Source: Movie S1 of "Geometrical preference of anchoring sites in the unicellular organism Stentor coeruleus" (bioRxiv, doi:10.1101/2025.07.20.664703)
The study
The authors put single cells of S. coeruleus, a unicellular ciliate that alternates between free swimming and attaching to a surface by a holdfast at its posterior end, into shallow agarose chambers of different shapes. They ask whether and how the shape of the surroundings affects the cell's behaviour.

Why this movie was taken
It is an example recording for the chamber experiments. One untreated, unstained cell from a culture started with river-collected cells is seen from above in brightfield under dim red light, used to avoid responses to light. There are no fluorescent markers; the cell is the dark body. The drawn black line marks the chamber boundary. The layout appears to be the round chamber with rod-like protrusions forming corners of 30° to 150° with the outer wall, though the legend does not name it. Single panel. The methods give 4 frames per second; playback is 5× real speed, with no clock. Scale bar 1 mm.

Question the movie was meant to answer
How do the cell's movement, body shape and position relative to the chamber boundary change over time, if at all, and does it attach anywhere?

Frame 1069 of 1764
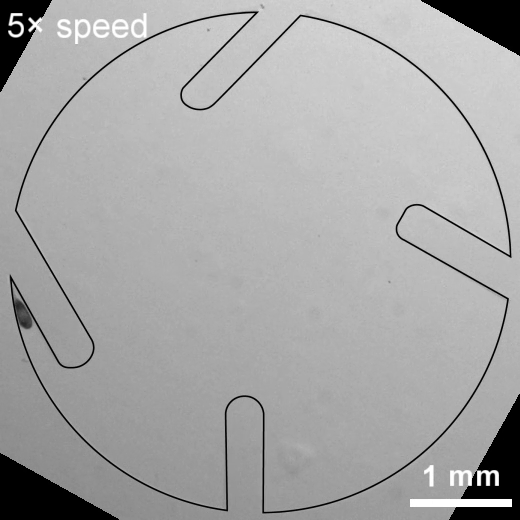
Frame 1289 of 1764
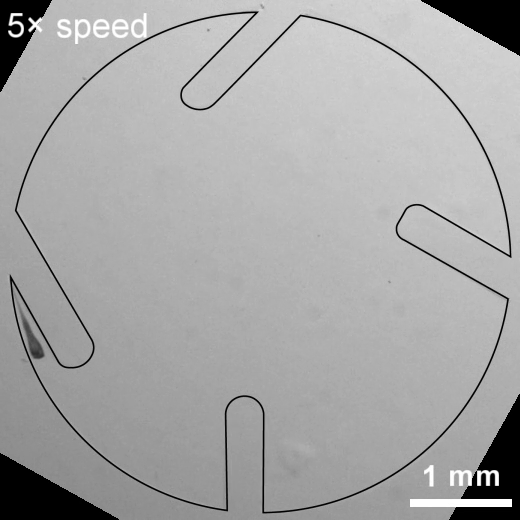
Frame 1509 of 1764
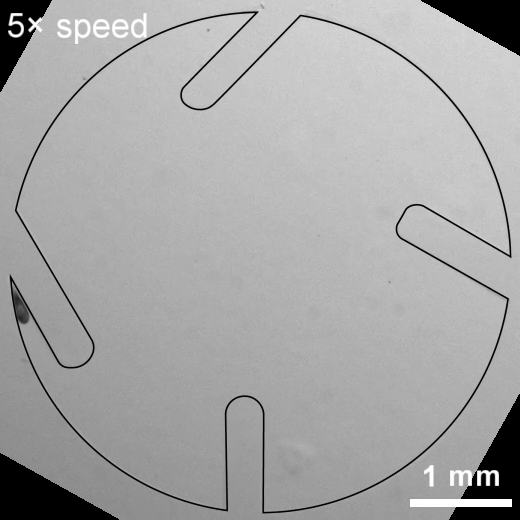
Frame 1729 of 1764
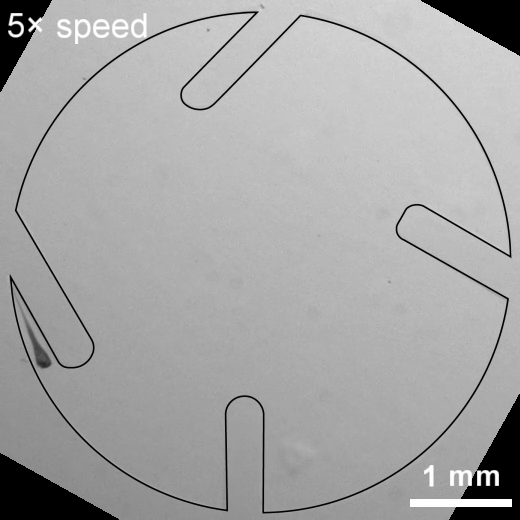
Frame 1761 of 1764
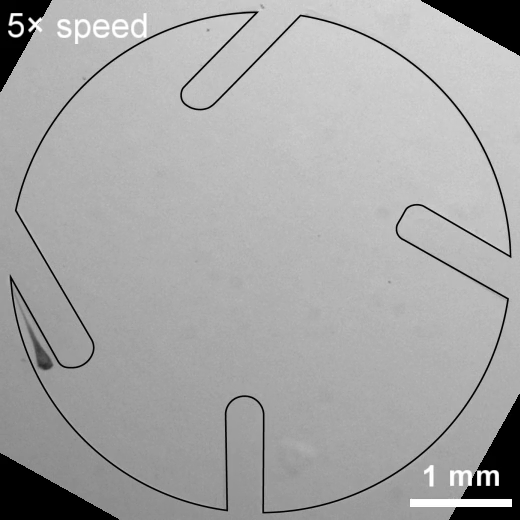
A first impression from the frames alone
The stalk goes slack and folds during a slow retreat, which suggests withdrawal by pushing or twisting and not only by myoneme pulling. Seen: around frame 1358 the broad anterior is drawn back and tilted toward the rod flank, while the thin stalk is irregular and bent near its tip. At frame 1409 separate dark spots and a kink remain near the apex. By frames 1610-1761 the stalk is straight again. Earlier interval tracking put the retreat at up to about 0.12 mm/s over about 5 s, much slower than the known millisecond myoneme contraction. A stalk that shortened by its own contraction should stay fairly straight and thicken, so a slack stalk suggests compression from the body. Inference: ciliary reversal could drive the body back toward its anchor. Alternatively, ciliary rotation of the body about a fixed holdfast could twist the stalk until it buckles into a loop. Delayed relaxation of the stalk cortex, or folding in depth, could look the same.

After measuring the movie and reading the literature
Anchored Stentor's stalk shortens, bending only slightly
In the one retreat of one long-stalked, anchored single-celled Stentor that could be measured, the stalk shortened and thickened almost fully in step with the retreat and bent only slightly, so the movie does not show a slack stalk, and whether the cell pushed or twisted could not be tested.

This is one bent event in one cell, out of three retreats in the movie, and the tests that would name its cause (flow, axial rotation, calcium, side view) cannot be run on it.

The anchored cell does withdraw slowly, and its stalk does bend, but it is not slack in bulk in the image plane. At frame 1345 the cell is a straight trumpet 0.785 mm long. By frame 1372, about 7 s later at 4 frames per second, it is 0.43 mm long, with the visible tip nearly fixed and a peak retreat of 0.126 mm/s. From frame 1351 the posterior stalk makes a shallow S, and a dark bead appears about 0.06 mm from the tip, still there at frame 1417. Posterior path/chord rises from 1.0014 +/- 0.0004 to at most 1.019. That is outside the noise just before, though slow elongation also reaches 1.008, so only the higher values are distinctive.

The first reader argued that a stalk shortening by its own contraction should thicken and stay fairly straight. Measured, it largely did. Midline length fell with end-to-end distance; the excess path was about 10 um against 350 um of retreat. Stalk width at 0.1 mm doubled, from 33 to 69 um, and shortening preceded the visible bend. Rendered kinks were detected by the posterior measure, although tight ones were underestimated in whole-cell length.

Some measurements go against simple contraction. Stalk density rose more than width squared, by a factor of 9.5 against 2.4 at the bead. Pigment packing, thickening in depth or a short fold could each add this. The bead could hold roughly 80 um of former stalk (estimate). The denser posterior at equal length, compared with elongation, is not proof of a fold, because a straight retreat shows it too.

The other two retreats (909-957, 1417-1440) start from shorter, thicker stalks and end almost straight (at most 1.004). None of the five other movies opened shows a long-stalked anchored cell retreating in the frames viewed. In S10 and S11 free cells bend or double back their tails while turning, so a bent posterior alone is not a sign of compression.

The source paper very probably plots this retreat in Fig. 2C. It reports slow contraction before anchoring; I found no mention of the bend in the passages read. The nearest earlier paper, PMC9663998, reports contraction of attached cells and occasional bending during adhesion. What is left is a small shape detail. Uneven contraction is the simplest cause (inference); pushing or twisting is unsupported and untested.

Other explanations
(1) Contraction with a short piece of stalk lagging and folding into the bead (about 22%). For: bead keeps its place through re-extension; excess density equals very roughly 0.08 mm of original thin stalk (my estimate); density outruns width squared. Against: under a quarter of the 0.35 mm retreat; a contracted foot would look the same. (2) Ciliary reversal pushing the body back so the stalk buckles (about 6%). For: brief S-bend; backward swimming is mapped near sharp corners (Fig. S3). Against: path length is lost along with chord. Untested: flow. (3) Axial rotation twisting the stalk into a loop (about 4%). Untested: no stripes resolved. (4) Artefact or geometry alone (about 3%): the drawn line hides the apex and biases density when the cell is broad; tilt in the 0.3 mm deep chamber could foreshorten. The bend lies in clear space over many frames. Free cells in S10 and S11 (2 of 2) bend or double back their tails while turning, so a bent posterior alone does not diagnose compression against an anchor.

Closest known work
Nearest: PMC9663998 (opened in passages): anchored Stentor contracts and re-elongates while staying attached, and 'bending behavior' is mentioned during adhesion; its stimulus-evoked trumpet-to-droplet contraction takes 2.1 and 15.6 ms, this retreat several seconds. Source preprint 10.1101/2025.07.20.664703 (opened): slow contraction before anchoring, and the Fig. 2C length dips. What is left as new is only the shape detail in one event: a shallow S-bend and a bead near the holdfast during a seconds-long retreat. PMC8017755 (opened in passages): slow (100-250 s) contraction with folding, and twisting/pulling, in wounded Stentor; different situation. PMC6189993 (listing only): Vorticella stalk coils in milliseconds; different organ.

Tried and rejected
The first midline tracer used a wrong apex position and gave spurious path/chord of 1.05-1.08; discarded and redone from the true tip with a synthetic control. Whole-cell integrated density as a test for hidden stalk was rejected because it drops when the broad cell lies under the drawn line. Denser posterior at equal length was dropped as evidence for a fold because a straight retreat (frame 922) shows it too. Only every third frame was decoded (0.75 s), so millisecond steps, ciliary reversal and rotation could not be tested.

